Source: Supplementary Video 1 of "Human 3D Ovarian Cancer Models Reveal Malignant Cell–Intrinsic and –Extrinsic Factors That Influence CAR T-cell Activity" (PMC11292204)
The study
The authors build human cell models of high-grade serous ovarian cancer, from monolayers and spheroids to collagen gels and a microfluidic chip, and use them to study what affects CAR T-cell activity.

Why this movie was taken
It is part of the live analysis of T-cell behaviour in gels. OvCAR3 ovarian cancer cells and primary human omental fibroblasts were grown together in a collagen gel for 14 days, then CAR T cells were added (up to 3 days). The gel was cut into 350 µm slices and imaged live by spinning-disk confocal at 37°C. Green: CAR T cells (ZsGreen). Red: EpCAM antibody, used to label malignant cells. Blue: fibronectin antibody (extracellular matrix). Fibroblasts have no label of their own. White lines are probably T-cell tracks from the Imaris analysis, but the text does not say so. Which CAR was used is not stated. Methods give one image every 30 s for 30 min; no clock is printed, and how the movie frames map to this is unsure. Single panel. Scale bar 50 µm.

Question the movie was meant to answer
How do individual CAR T cells behave in this gel; do they stay in place or travel, and how fast and how far?

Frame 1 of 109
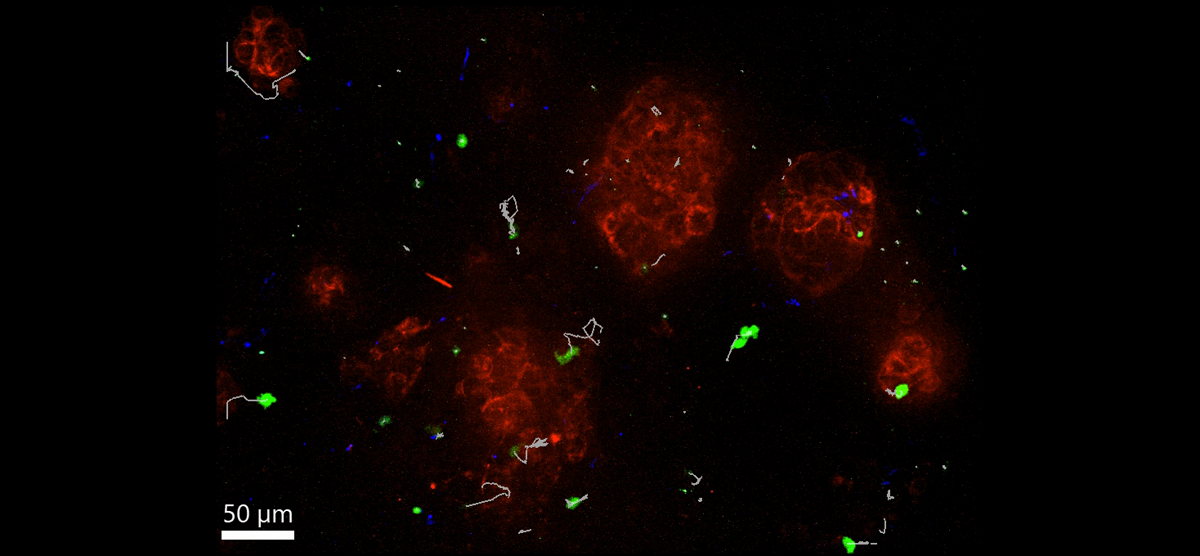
OvCAR3 carcinoma cells have grown over 14 days into compact nests within collagen, the largest roughly 90 by 130 µm. EpCAM outlines their cell borders as a honeycomb, which fits epithelial cells that still adhere to one another. Omental fibroblasts share the gel unseen, so the dark space between nests is matrix and probably stroma, not emptiness. Fibronectin appears only as short strands and specks, either because little was deposited or because the antibody penetrated poorly.

CAR T cells must cross this matrix to touch their targets. In other 3D collagen gels, T cells crawl by actin-driven amoeboid movement, squeezing through pores, and they slow or stop when a receptor engages antigen. The movie asks which cells travel and which stay.

At the start, ZsGreen T cells are sparse and mostly lie between nests or at their margins; one abuts a small nest, and few overlap nest interiors. Some are rounded, while one near the lower large nest is elongated and irregular, a shape suggesting motility. A bright cluster between nests may be touching or dividing T cells. The lines, if they are whole-movie tracks, already predict mixed behaviour: long paths, tight tangles and barely any displacement. Many of the shortest belong to specks too small to be intact T cells, probably debris.

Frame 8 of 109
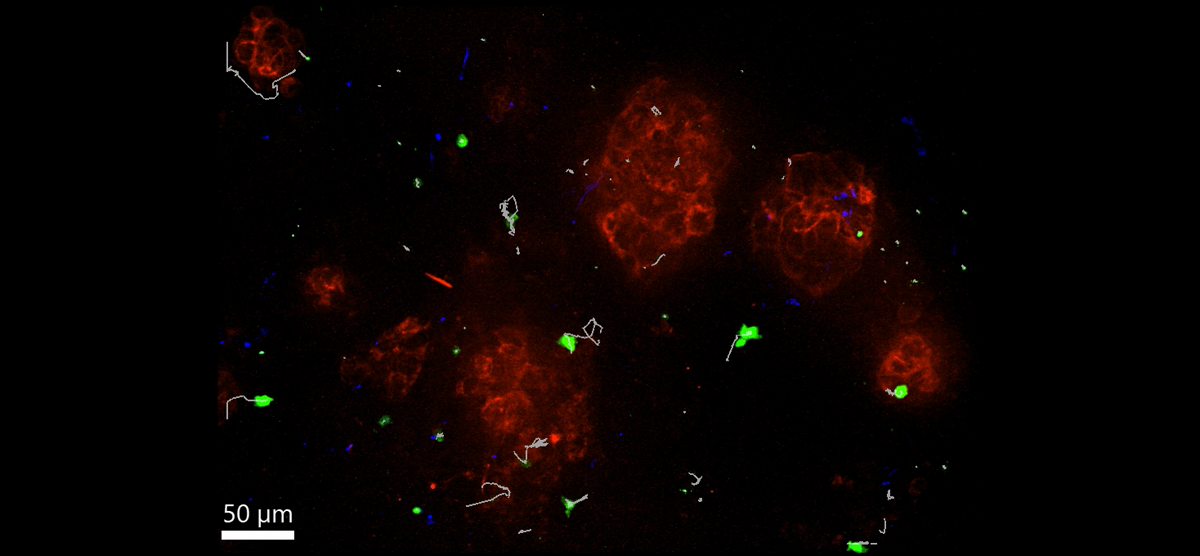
A minority of the CAR T cells are crawling while the rest hold position. The EpCAM-labelled nests stay put, so this is the T cells' own movement, not gel drift. Each image is held for about two movie frames, so at 30 s per image this interval lasts about 2 min. The fastest mover is a very faint T cell below the lower nest, which runs about 20 µm along its hooked track, roughly 10 µm/min. The T cell at the edge of the lower large nest pulls its elongated body into a compact, brighter shape and shifts about 9 µm, probably a rear retraction, although rising into the focal plane would also brighten it. Fainter T cells, one between the nests and one within the lower nest's outskirts, move about 8–12 µm, or 4–6 µm/min, and the cells at the left and bottom edges move a few µm.

Below the lower nest, a brighter T cell extends arms with little net displacement, as if probing the collagen. The cell abutting the small nest stays rounded and still, which could mean antigen-induced arrest or simple inactivity. The bright cluster reshapes slightly without separating. Cells are now advancing along lines already drawn ahead of them, supporting whole-movie tracks.

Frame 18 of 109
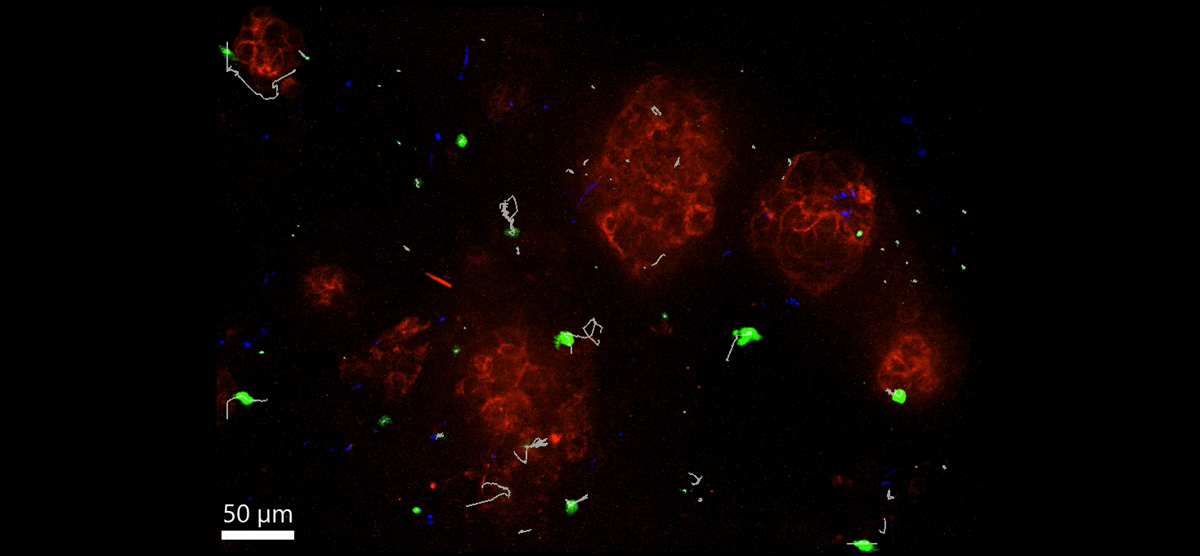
CAR T cells crawl here by repeated protrusion and retraction. The T cell at the left edge pushes a faint front forward, lengthens and then draws its rear into a compact wedge, advancing 2–4 µm in each successive image. It covers about 13 µm, or 5 µm/min at 30 s per image, so it crawls fairly steadily. This fits amoeboid squeezing through collagen, with myosin contraction probably drawing up the rear. The T cell at the bottom edge drifts one way and then reverses, so motion does not guarantee travel.

A new T cell appears midway through beside the upper-left nest and stretches toward its margin, having crawled in from outside the field or from another depth. In the lower nest's outskirts, a faint T cell turns back about 12 µm toward the tumour cells, most of it in one step. The probing cell below the lower nest withdraws its arms and rounds up in place, while the bright cluster reshapes without separating.

The T cell on the small nest slides only about 4 µm and keeps contact, so it is confined rather than completely still. All nests keep their EpCAM outlines, so no killing is evident yet.

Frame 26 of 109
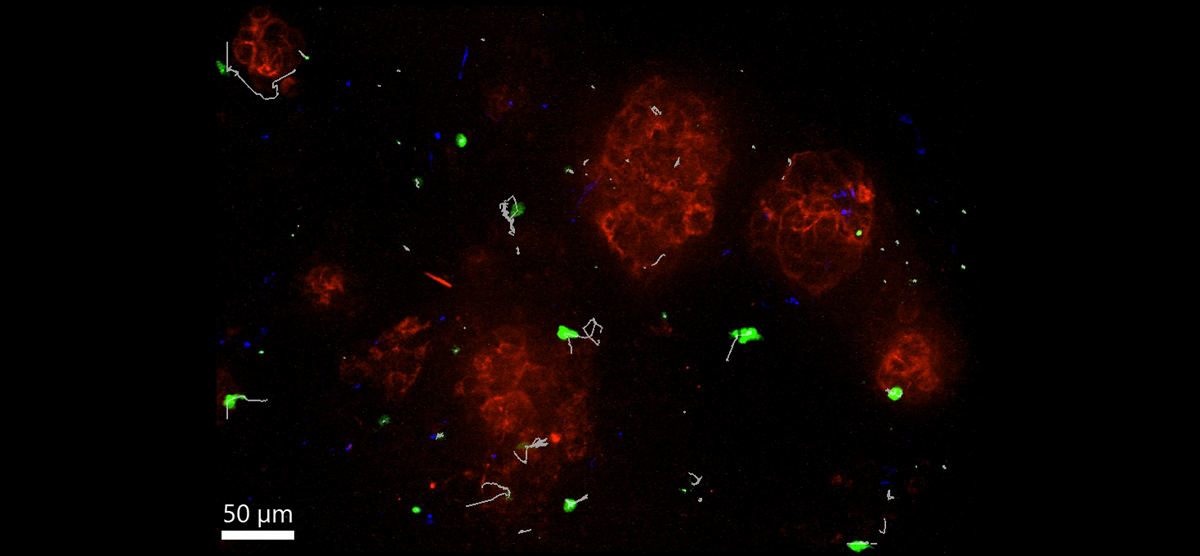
The crawling CAR T cells now search locally at the pace set by their protrusion–retraction cycle. The faint T cell between the nests is the most mobile: it climbs about 15 µm around its looped track, roughly 8 µm/min at 30 s per image. Its tangled track predicts a wandering path with little net travel, as expected of a cell following collagen pores rather than a strong chemotactic cue.

The T cell at the left edge stretches outward, then gathers into a compact body and almost pauses, having moved about 9 µm. It has reached the flank of an EpCAM-positive nest cut off by the field boundary, so tumour contact may contribute to the pause, though overlap in depth would look the same. In the lower nest's outskirts, the faint T cell lies over EpCAM-labelled cells and barely shifts; whether it sits between them or at another depth is not resolved.

The T cell beside the upper-left nest dims, then brightens about 10 µm farther along the nest's flank, so it is skirting the nest rather than pressing in. The bottom-edge cell again goes back and forth. The T cell on the small nest shifts only about 3 µm and keeps contact. Nests remain intact, showing no visible killing.

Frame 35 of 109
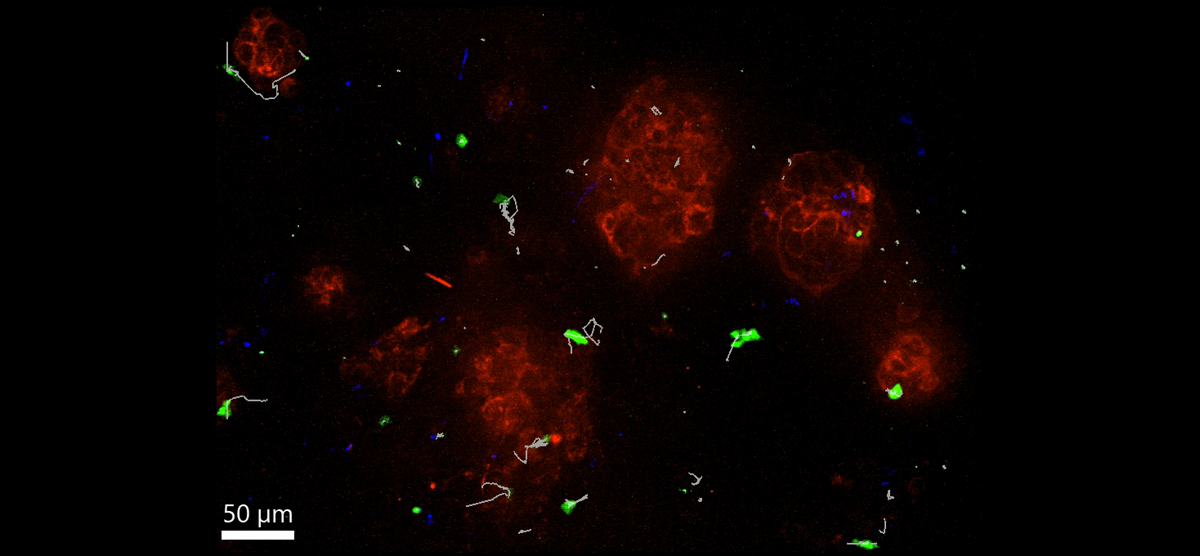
The CAR T cells change direction here, and the turns use up much of their travel. The faint T cell between the nests climbs about 11 µm, then hooks sideways for another 6–7 µm over the top of its looped track, about 9 µm/min at 30 s per image. A new leading edge probably finds an easier collagen gap, though chemokine or stromal contacts could also steer it.

The T cell at the lower nest's edge flattens, pushes out its far side and slides about 7 µm, mostly along the nest's margin and only slightly outward, so brief proximity has not held it. In that nest's outskirts, the faint T cell crosses about 17 µm over EpCAM-positive cells to lie beside a bright EpCAM-positive body, so tumour overlap does not stop it moving. At the left edge, the T cell turns along the flank of the nest cut by the field boundary, drawing its body about 8 µm toward that nest's lower end.

The T cell on the small nest changes from round to wedge-shaped without leaving. Its cortex is active, which argues against simple inactivity and fits probing or antigen-induced arrest. The bright cluster extends a small lobe but stays together, and EpCAM outlines remain intact.

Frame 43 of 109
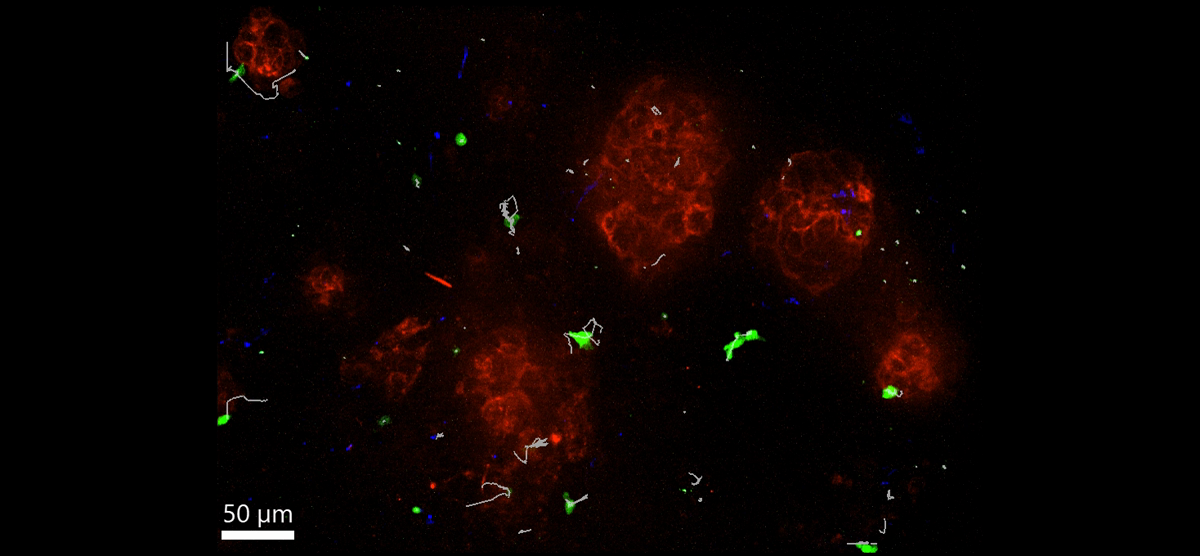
The CAR T cells keep polarising and re-polarising, so their crawling still produces little net travel. The faint T cell between the nests abandons its sideways turn and moves about 16 µm back down its own tangled path: an early step, a near-stall, then faster steps. That is about 8 µm/min at 30 s per image. In human ovarian tumour slices, T cells similarly shuttle forward and backward where collagen fibres leave narrow gaps [PMC4600956]. This cell is probably reusing a passable gap too, though a change of polarity alone would suffice. The faint T cell in the lower nest's outskirts also returns, about 15 µm back over the EpCAM-positive cells it had just crossed.

The T cell by the lower nest holds still, raises a small protrusion, then fans into a triangle about 4 µm along, as if several fronts were competing. The bright cluster slowly feeds material into a lobe about 12 µm long, leaving two masses joined by a neck. This fits one T cell pulling away from another, or a single cell stretching.

Beside the upper-left nest, a T cell lengthens toward the tumour margin, while the cell on the small nest slides about 4 µm and keeps contact. No nest visibly breaks down.

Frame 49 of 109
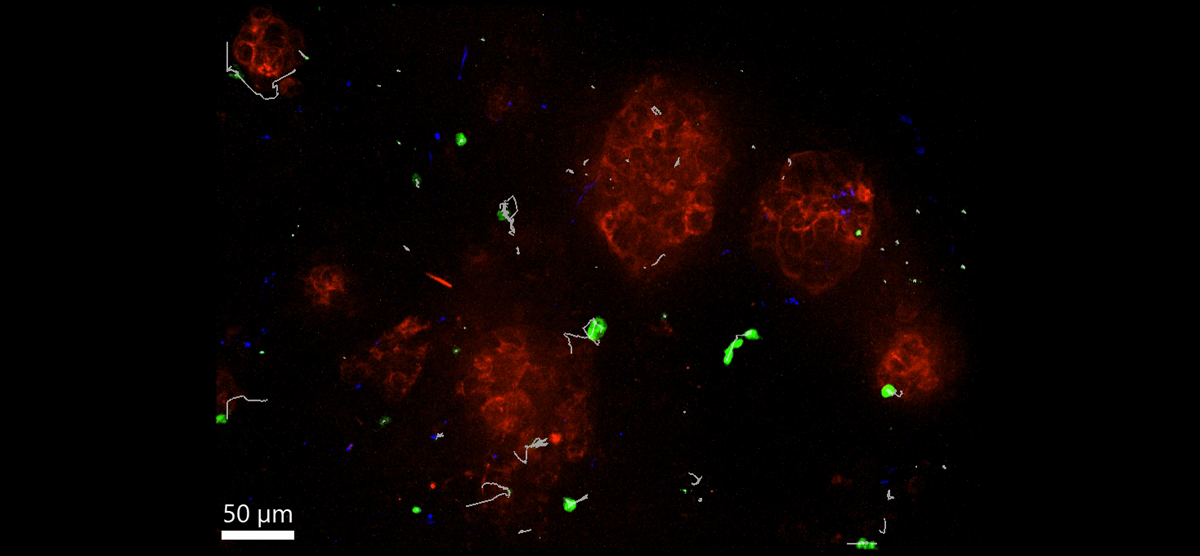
The T cell by the lower nest resolves its competing fronts, and one direction wins. Its triangle breaks into several short points, the body lengthens along one axis, and finally it gathers into a smooth oval. It advances 4–6 µm in each successive image and ends about 12 µm farther from the tumour cells, roughly 8 µm/min at 30 s per image. One leading edge probably suppressed the others before myosin contraction drew up the rear.

The bright cluster, last described as two masses, now looks like three beads joined by thin necks. That could be several T cells strung together, or a single cell pinched where it squeezes through narrow collagen gaps; nothing has separated.

The faint T cell between the nests slows, reversing about 8 µm up its tangled path. The T cell below the lower nest shortens its arm and rounds up in place again, and the cell on the small nest becomes rounder while keeping contact. Beside the upper-left nest, a T cell fades, probably leaving the imaged depth. The nests still show no breakdown.

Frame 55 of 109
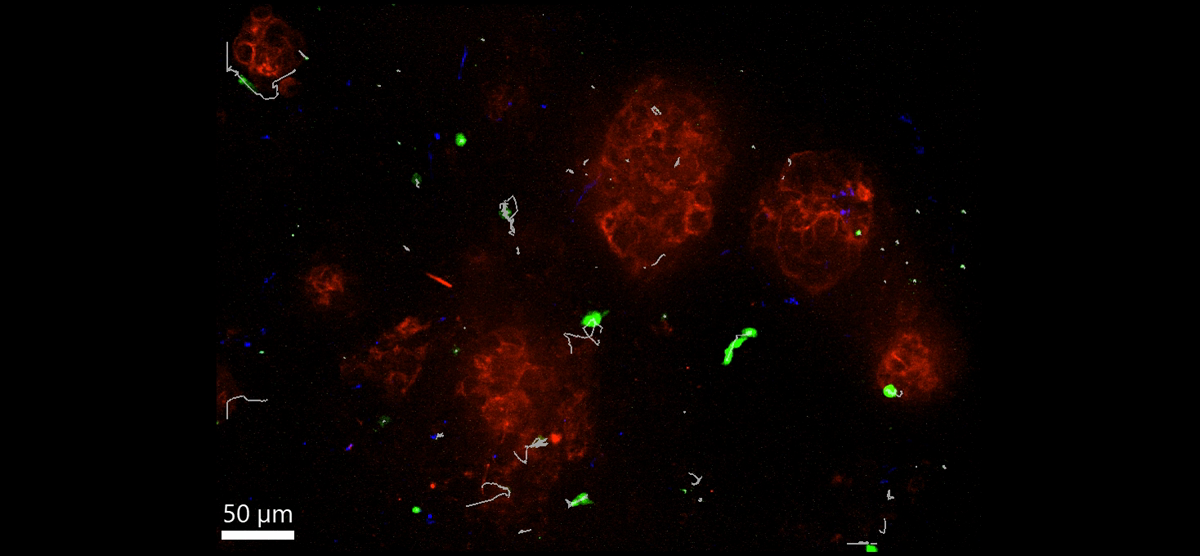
Several CAR T cells re-polarise in this interval, and two reach the edge of the imaged volume. The T cell by the lower nest loses its smooth oval, turns ragged as it puts out several short points, then gathers again with a single thin projection on the side away from the tumour cells. It shifts only about 8 µm, so competing fronts again seem to cost it travel. The T cell below that nest stays round at first, then stretches and slides about 7 µm back along its short track, so rounding was a pause.

Beside the upper-left nest, the T cell that had faded brightens and lengthens about 9 µm farther along the tumour margin; it changed depth rather than leaving for good. The left-edge T cell shrinks from view and the bottom-edge one is nearly gone, so their short tracks partly reflect the field boundary.

The bright cluster's necks fill in, leaving a more continuous ribbon; this favours one stretched cell, though touching cells remain possible. The T cell on the small nest keeps contact, and all nests stay intact.

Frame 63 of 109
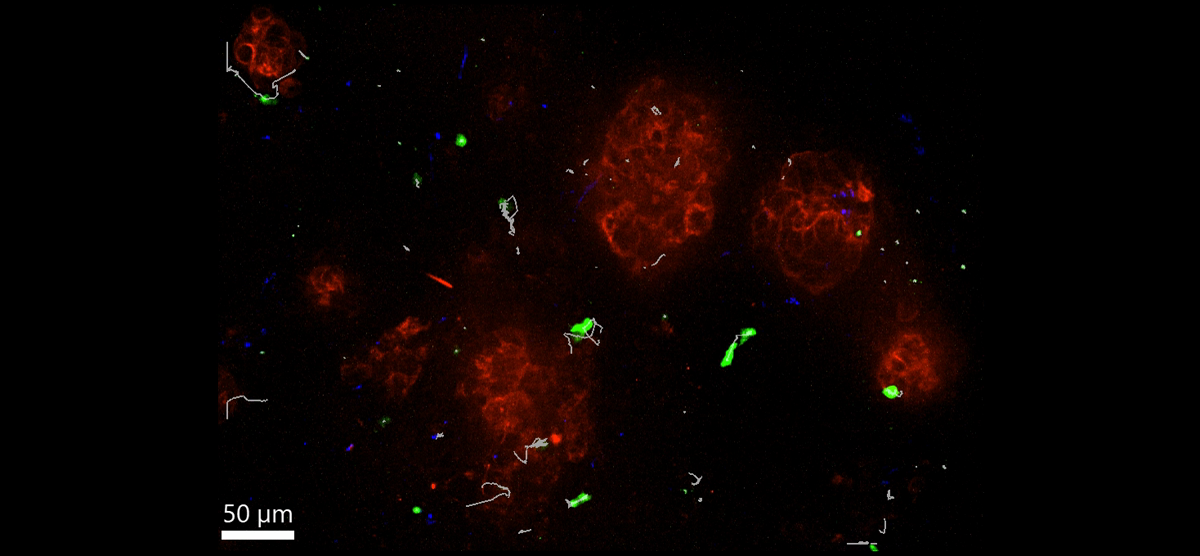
Two CAR T cells use the tumour margin differently: one follows a nest, and the other turns back toward one. The T cell beside the upper-left nest crawls about 18 µm around its lower flank, roughly 9 µm/min at 30 s per image, hugging the curve without entering. In human ovarian tumours, T cells run parallel to the tumour border where dense collagen rings surround it [PMC4600956]. This cell may likewise be guided by aligned matrix or unseen stroma packed around the nest, or by weak contact with the tumour cells.

The T cell by the lower nest re-polarises: its outward projection shrinks, a new lobe forms on the tumour-facing side, and the body follows about 9 µm. Its earlier retreat was therefore a phase of local search, not lasting avoidance.

The T cell below that nest rounds up, then stretches again with little net travel. The bright ribbon thins at one neck, so one cell or several remains unresolved. The cell on the small nest flattens but keeps contact, and EpCAM outlines persist.

The cells appear to jump together because each image is shown for about two movie frames; from image to image their crawling is more even.

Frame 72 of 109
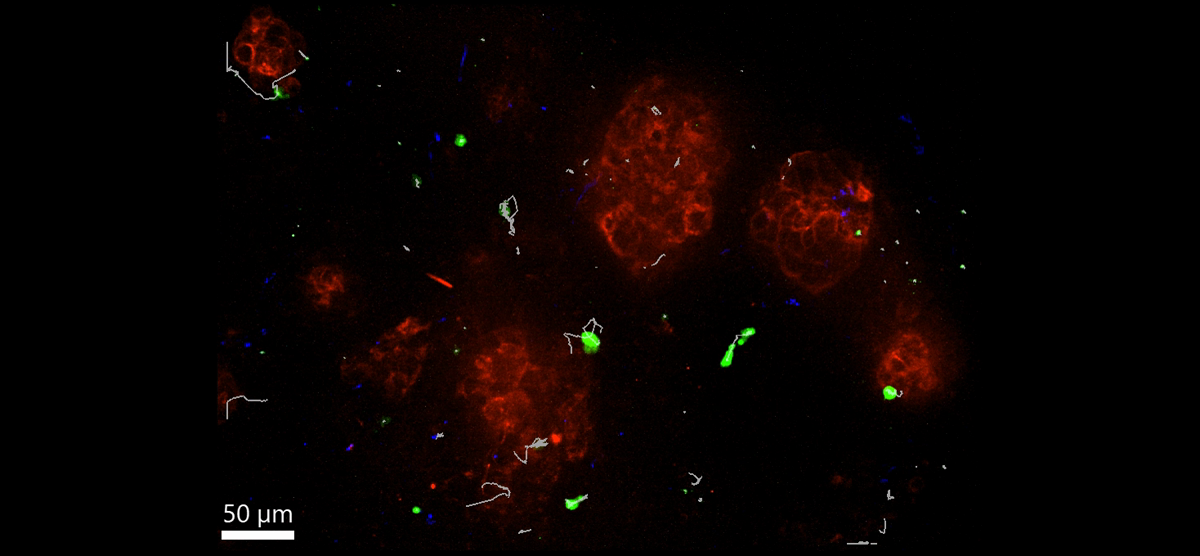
The T cell by the lower nest again turns away from the tumour cells. It first broadens and slides about 4 µm toward the nest, holds a blocky, several-pointed shape, then gathers into an oval and moves about 12 µm outward, 8 µm of it between two successive images. That step is about 16 µm/min at 30 s per image, against a near-halt just before, so its speed comes in bursts. Its turn toward the nest was therefore brief and ended without lasting engagement.

Beside the upper-left nest, the T cell crawls about 10 µm farther around the underside and reaches the notch by a small EpCAM-positive lobe. This strengthens the case for guidance along the margin, by matrix, stroma or the tumour cells themselves.

The T cell below the lower nest extends one way, then reverses about 7 µm and compacts. The faint T cell between the nests barely travels, and the bright ribbon stays stretched, its connection very thin. The T cell on the small nest rounds up in contact, and the nests remain intact.

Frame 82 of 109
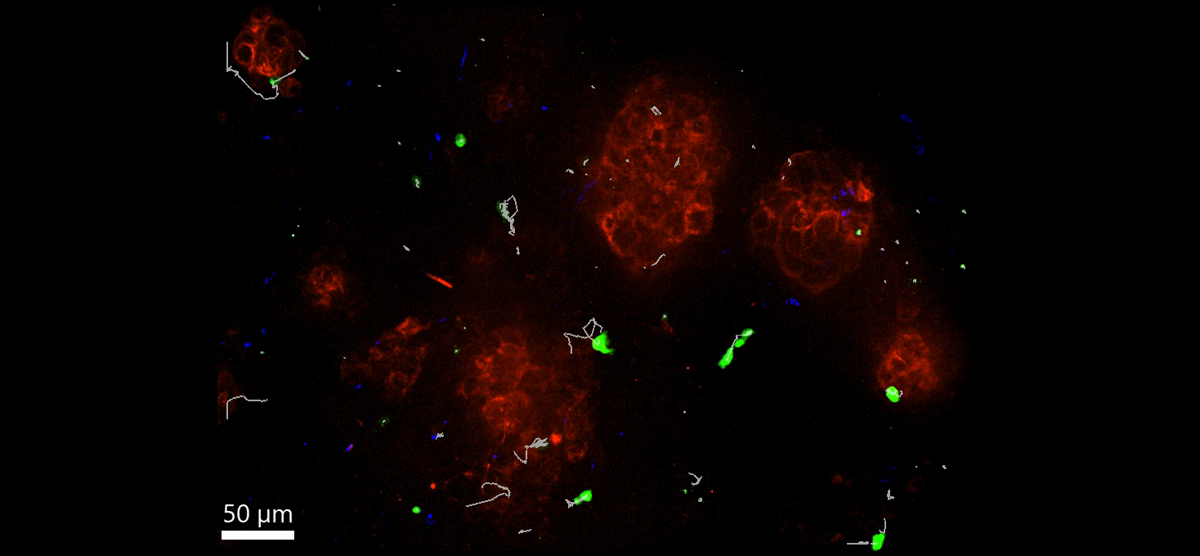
The T cell beside the upper-left nest now turns inward. It moves about 10 µm up into the notch between the main nest and its EpCAM-positive lobe, narrowing to a thin sliver and then showing only a small, dimmer body at the head of the cleft. It is probably squeezing through a tight gap at the tumour border, though sliding over the nest at another depth would look similar, so entry between tumour cells is unproven.

The T cell by the lower nest continues outward, but only about 8 µm. It first puts out ragged points, lengthens sideways, then spreads into a fan, so its last burst gave way to renewed competition between fronts. The T cell below that nest stays elongated and moves back about 8 µm along its short track, mostly in two separate steps.

A bright T cell crawls in across the bottom edge, then nearly stalls. It may be the earlier bottom-edge cell returning or another one. The ribbon stays connected, while the T cell on the small nest changes outline but keeps contact. The nests show no breakdown.

